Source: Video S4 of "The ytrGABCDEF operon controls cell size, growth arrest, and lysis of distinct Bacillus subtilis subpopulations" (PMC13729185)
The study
The authors compare B. subtilis strains lacking all or parts of the ytr operon, which encodes putative ABC transporter components, using microscopy at different temperatures and growth phases.

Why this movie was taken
It is one of a set of timelapses of the wild type and several ytr mutants. This one shows strain GP3196 (ΔytrAE): it lacks YtrA, the operon's repressor, so the remaining ytr genes are expressed constitutively, and it also lacks YtrE, an ATP-binding subunit. Overnight cultures grown at 37°C were diluted in fresh medium, grown in liquid at 24°C for 4 h, readjusted to OD600 0.05 and spotted on a film of 1.2% agarose with 10% LB. Single panel, phase contrast only, no fluorescent marker; 100x objective. Recorded at 24°C, one image every 5 min for 6 h (73 frames). Field of view 134.5 µm; no clock or scale bar visible in the frames shown.

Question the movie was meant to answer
How do individual cells of this mutant behave over time at 24°C, in growth, size, shape and fate, and do all cells behave alike?

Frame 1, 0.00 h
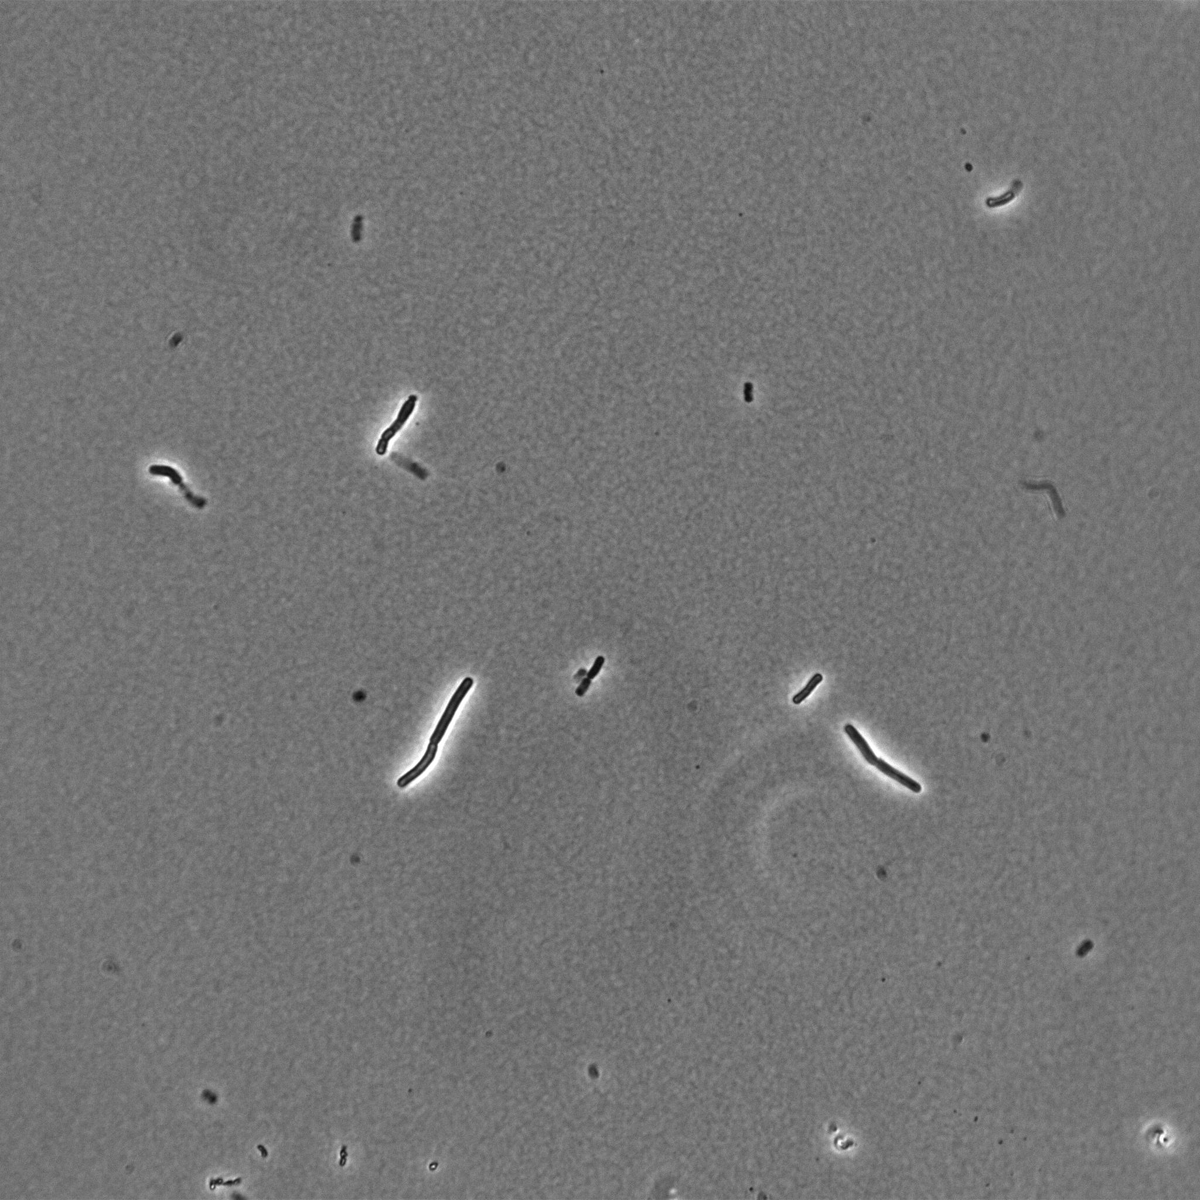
Bacillus subtilis grows as a rod by inserting peptidoglycan along its side walls, while turgor stretches the envelope and autolysins cut old wall. It divides by building a septum, and sisters often stay joined until the septal wall is split. In this strain, loss of the repressor YtrA leaves the remaining ytr transporter genes permanently on, but without the ATPase YtrE. Other work reports thicker walls in such strains, ΔytrAE included (PMC8060467), and a subpopulation of small, non-growing cells that tends to lyse when only part of the operon is on (PMC13729164). So the movie asks whether each cell can keep extending, dividing and holding its envelope intact at 24°C.

The population already looks mixed after 4 h in the cold. Two smooth, phase-dark doublets, about 14 and 11 µm long, each bend or narrow near the middle, where a septum probably separates two sisters; with a single rod of about 4 µm nearby, they are the best candidates for growth. Other cells have lost regular rod shape: one is pinched and uneven in width, and a bent one joins a dark half of about 4 µm to a thin, paler half. A faded rod beside the pinched cell has lost most of its refractive contrast, as lysed cells do when cytoplasm leaks out. The short dark bodies may be small cells, remnants or debris. Whether lysis reflects the mutation, the cold or handling cannot be told from one frame.

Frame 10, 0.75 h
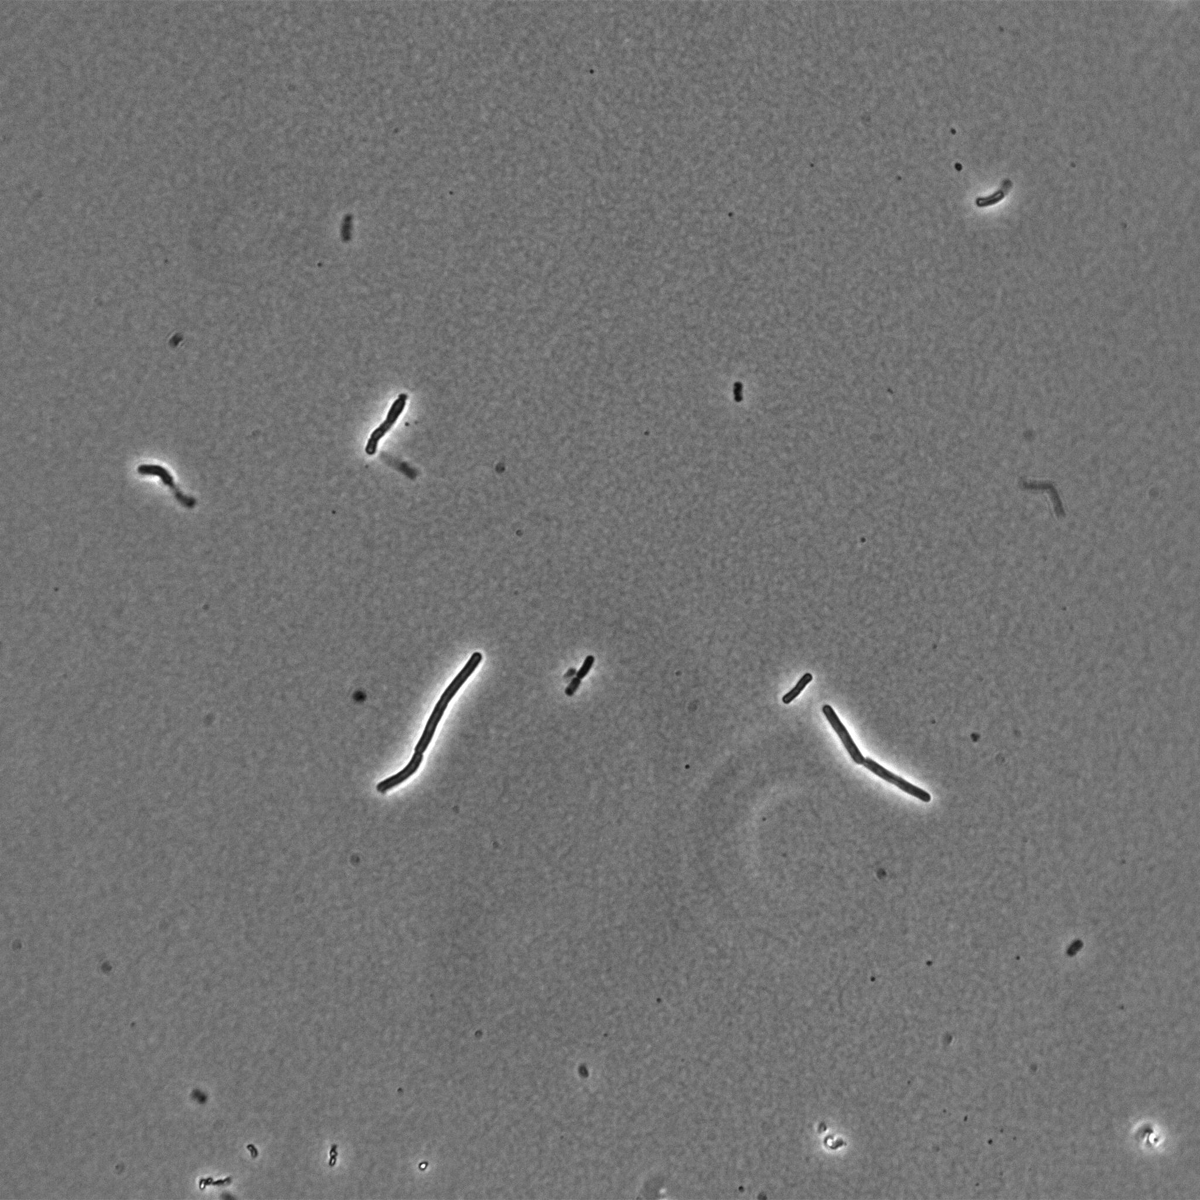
Two doublets keep building wall and extending, while every other body that could be alive stays arrested, so these cells do not behave alike. One doublet lengthens from about 14 to 18 µm and the other from about 11 to 15.5 µm, steadily and without visible widening or bulging. This fits turgor-driven side-wall extension in a coordinated envelope. In the longer doublet almost all the gain lies in one sister, which therefore doubles in roughly 1.2 h, while both sisters lengthen in the other, which doubles in about 1.5 h. The sisters stay attached at now sharper joints, so growth probably outpaces autolysin splitting of the septal wall.

The pinched cell and the bent cell hold their shape, and no new lysis appears. The single rod also stays near 4 µm, so my earlier hope that it would grow looks wrong so far.

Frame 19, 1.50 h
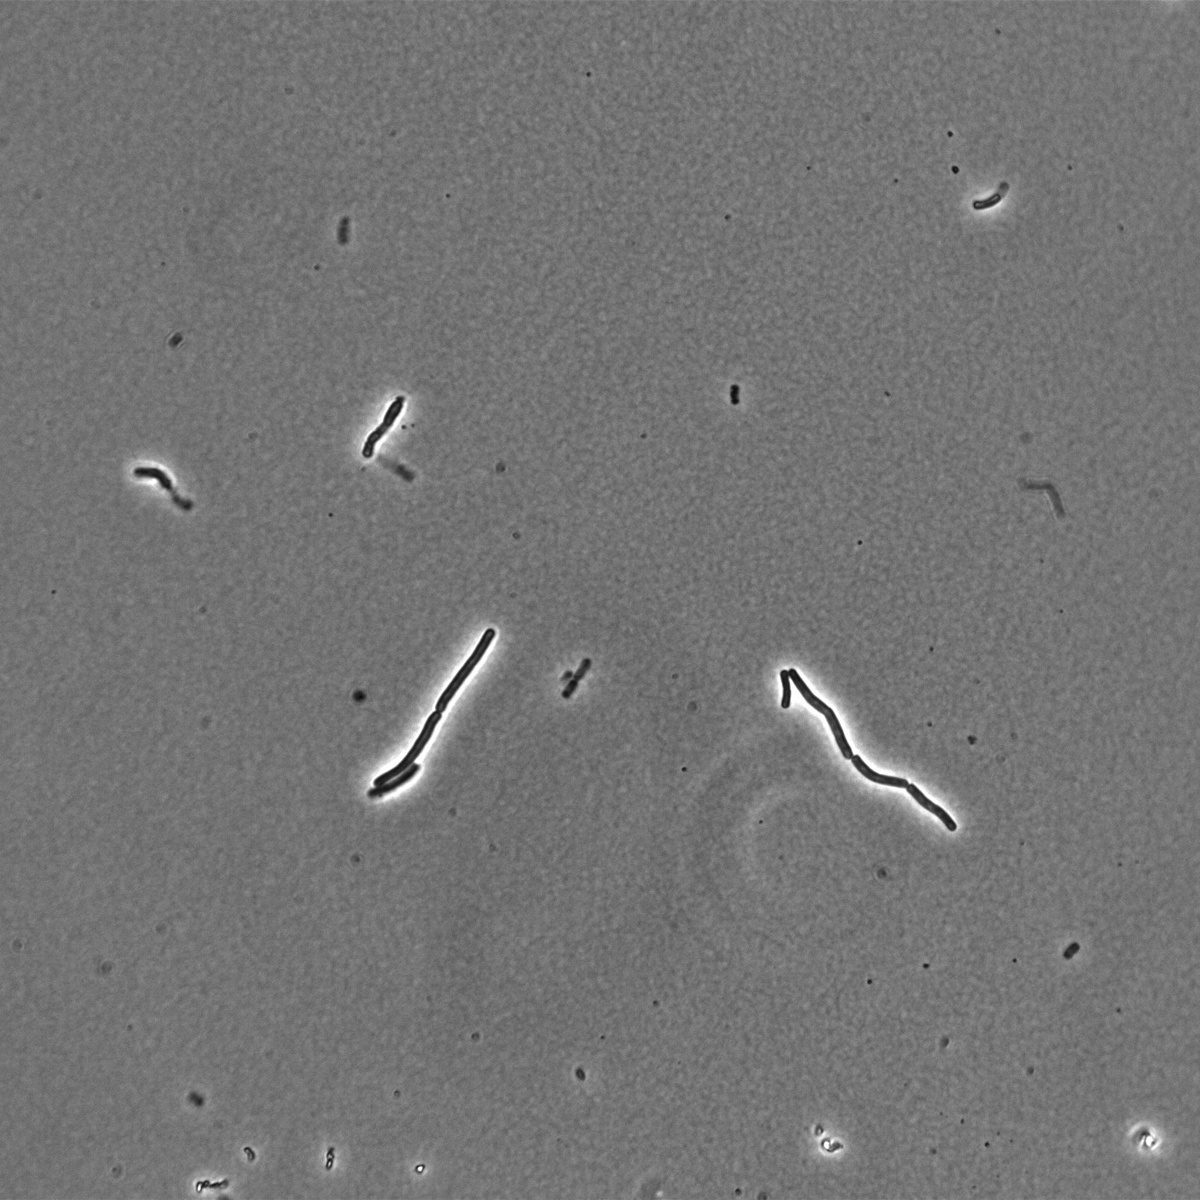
Growth and division now run in only three cells: one sister of the longer doublet and both sisters of the other. In the longer doublet, one sister extends from about 12.5 to 21 µm and is now split by a clear joint into two nearly equal daughters. Its partner stays near 6 µm, so siblings of one division have opposite fates. By 1.17 h their junction has given way, and the growing cell then slides along its arrested sister, suggesting that elongation strain helped break a weakened septal wall.

The other chain lengthens from about 15 to 25 µm; one sister shows a new joint by 1.17 h, the other only a bend. Both lineages now double in roughly 1 h, faster than in the first 45 min, perhaps as they adapt to the pad. The chain swivels the single rod, itself still not growing.

Between the two lineages, one of a joined pair of short bodies pales abruptly between 0.92 and 1.00 h, probably by lysis with loss of cytoplasm. Its partner keeps its contrast, so the failure stops at the junction between them.

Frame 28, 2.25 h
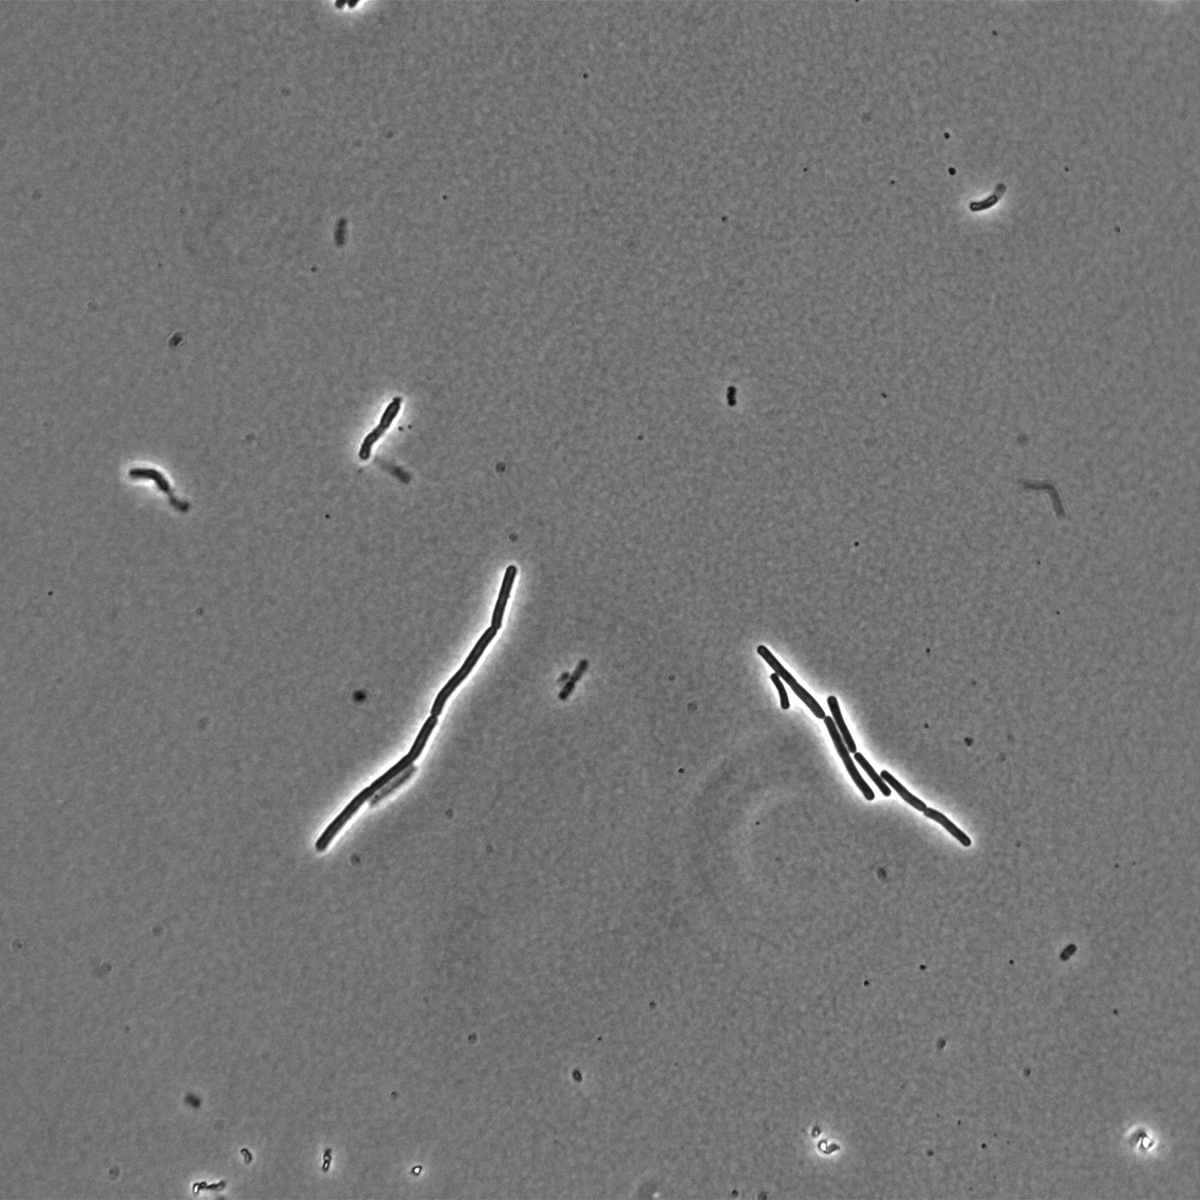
Growth and lysis now part the sisters of one lineage: the non-growing sister of the left-hand doublet, still about 6 µm long, fades from about 1.83 h to a grey ghost with a few dark granules. Its envelope probably failed and leaked cytoplasm, while the wall kept the rod's outline. The growing cells alongside stay dark and extend past it, so the failure is confined to one cell; whether the mutation or earlier damage caused it is unclear.

That growing lineage lengthens from about 21 to 38 µm, and the other from about 25 to 44 µm, both doubling in roughly 50 to 55 min at steady width. The first remains end to end, kinking at new probable septa. The second breaks between the original sisters by 1.67 h and at another joint by 2.17 h, its cells sliding side by side as elongation pushes them. The earlier bend in one sister is now a joint, so it probably marked a division site.

The single rod stays dark near 4 µm, so arrest has not meant lysis for every cell.

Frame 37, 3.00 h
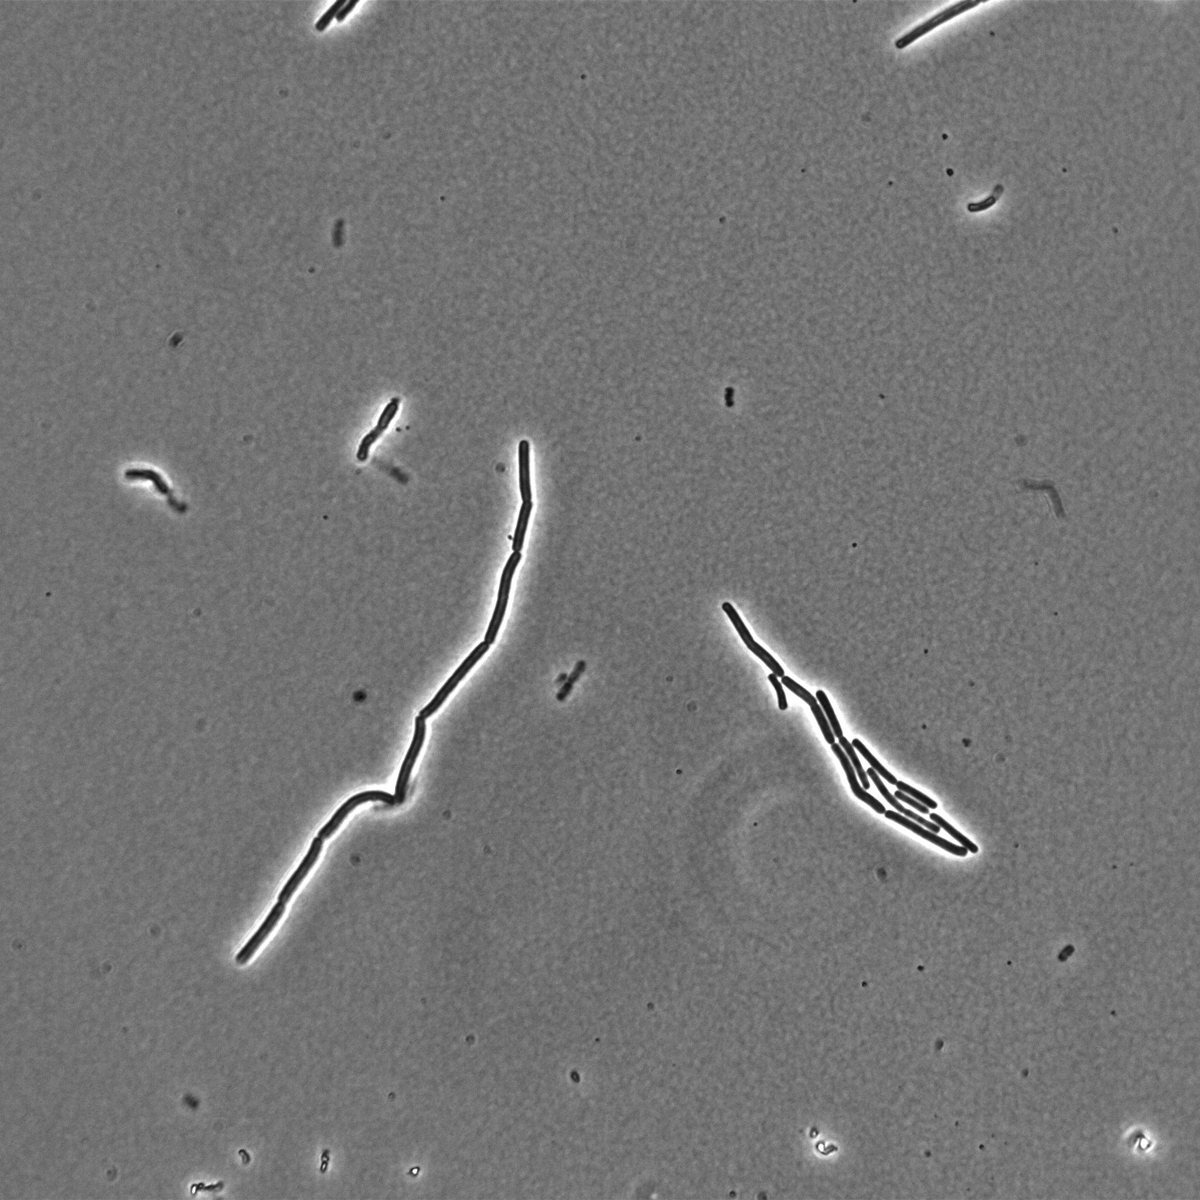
Both growing lineages keep doubling about every 50 min, but differences in how firmly daughters stay joined now give them different architectures. The left-hand lineage, from about 38 to 71 µm, adds new joints and remains one chain of roughly eight segments of 6-11 µm, so autolysins have probably not cut its septal walls fully. Its ends keep pushing outward until, between 2.83 and 3.00 h, it folds sharply at a joint beside the lysed sister. Growth against drag from the pad probably compresses the chain until it buckles there, and the ghost may act as an anchor. No cell pales or swells, so the envelopes withstand this bending.

The other lineage, now roughly 80 µm in total, separates at several joints; its cells slide into a parallel bundle while the far end barely advances.

More cells extend in from beyond the top edge, so growth is less rare than my three-cell count suggested. The single rod and the misshapen cells remain arrested.

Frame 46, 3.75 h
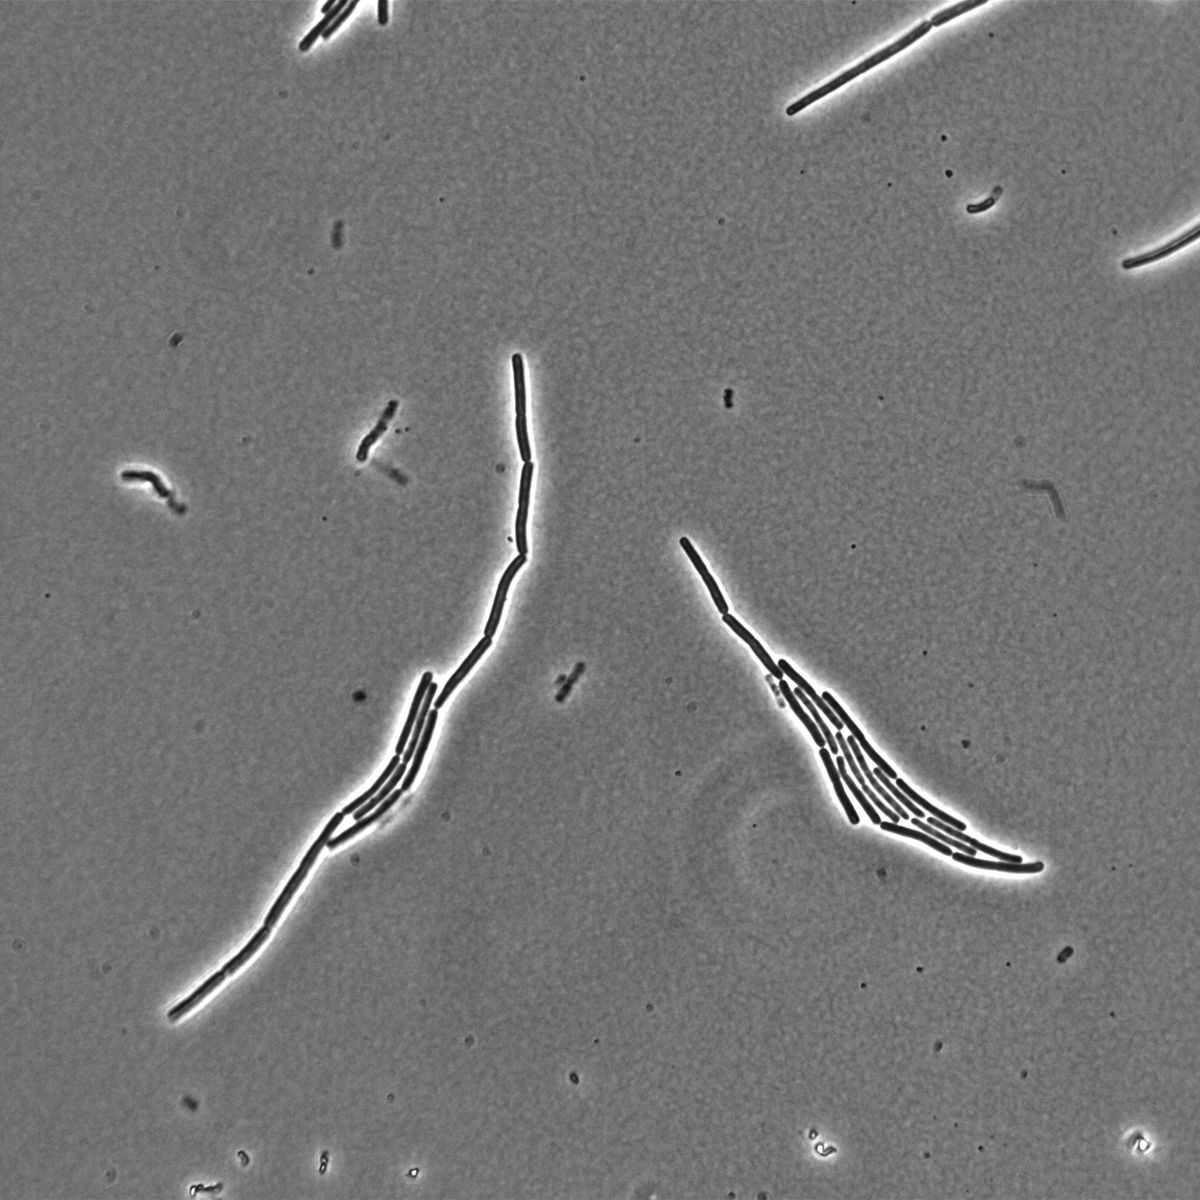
The compressed left-hand chain now yields at its joints. By 3.17 h it has broken just above the fold, and by 3.33 h at the fold itself; the freed cells slide past one another into three parallel files. Autolysins had probably thinned those septal walls, and elongation strain finished the separation. Cells toward both ends stay joined end to end. This lineage grows from about 71 to nearly 130 µm, still doubling in a little over 50 min, so separation neither needs nor causes a growth pause.

Two more arrested cells fail. Beside the other lineage, the single rod fades abruptly between 3.17 and 3.25 h to a granular ghost, probably by lysis, which overturns its role as my example of stable arrest. Growing cells touching it stay dark and build a broader bundle, now advancing at both ends. The pinched body, touched by no growing cell, loses one half: its interior pales at 3.08 h, darkens by 3.33 h and is ragged and granular by 3.42 h, as an envelope failure would look, while its other half stays smooth.

The bent body behaves differently. Its dark half starts to lengthen slowly, from about 5.3 to 5.8 µm, pushing its free pole outward, so this cell was probably dormant rather than dead.

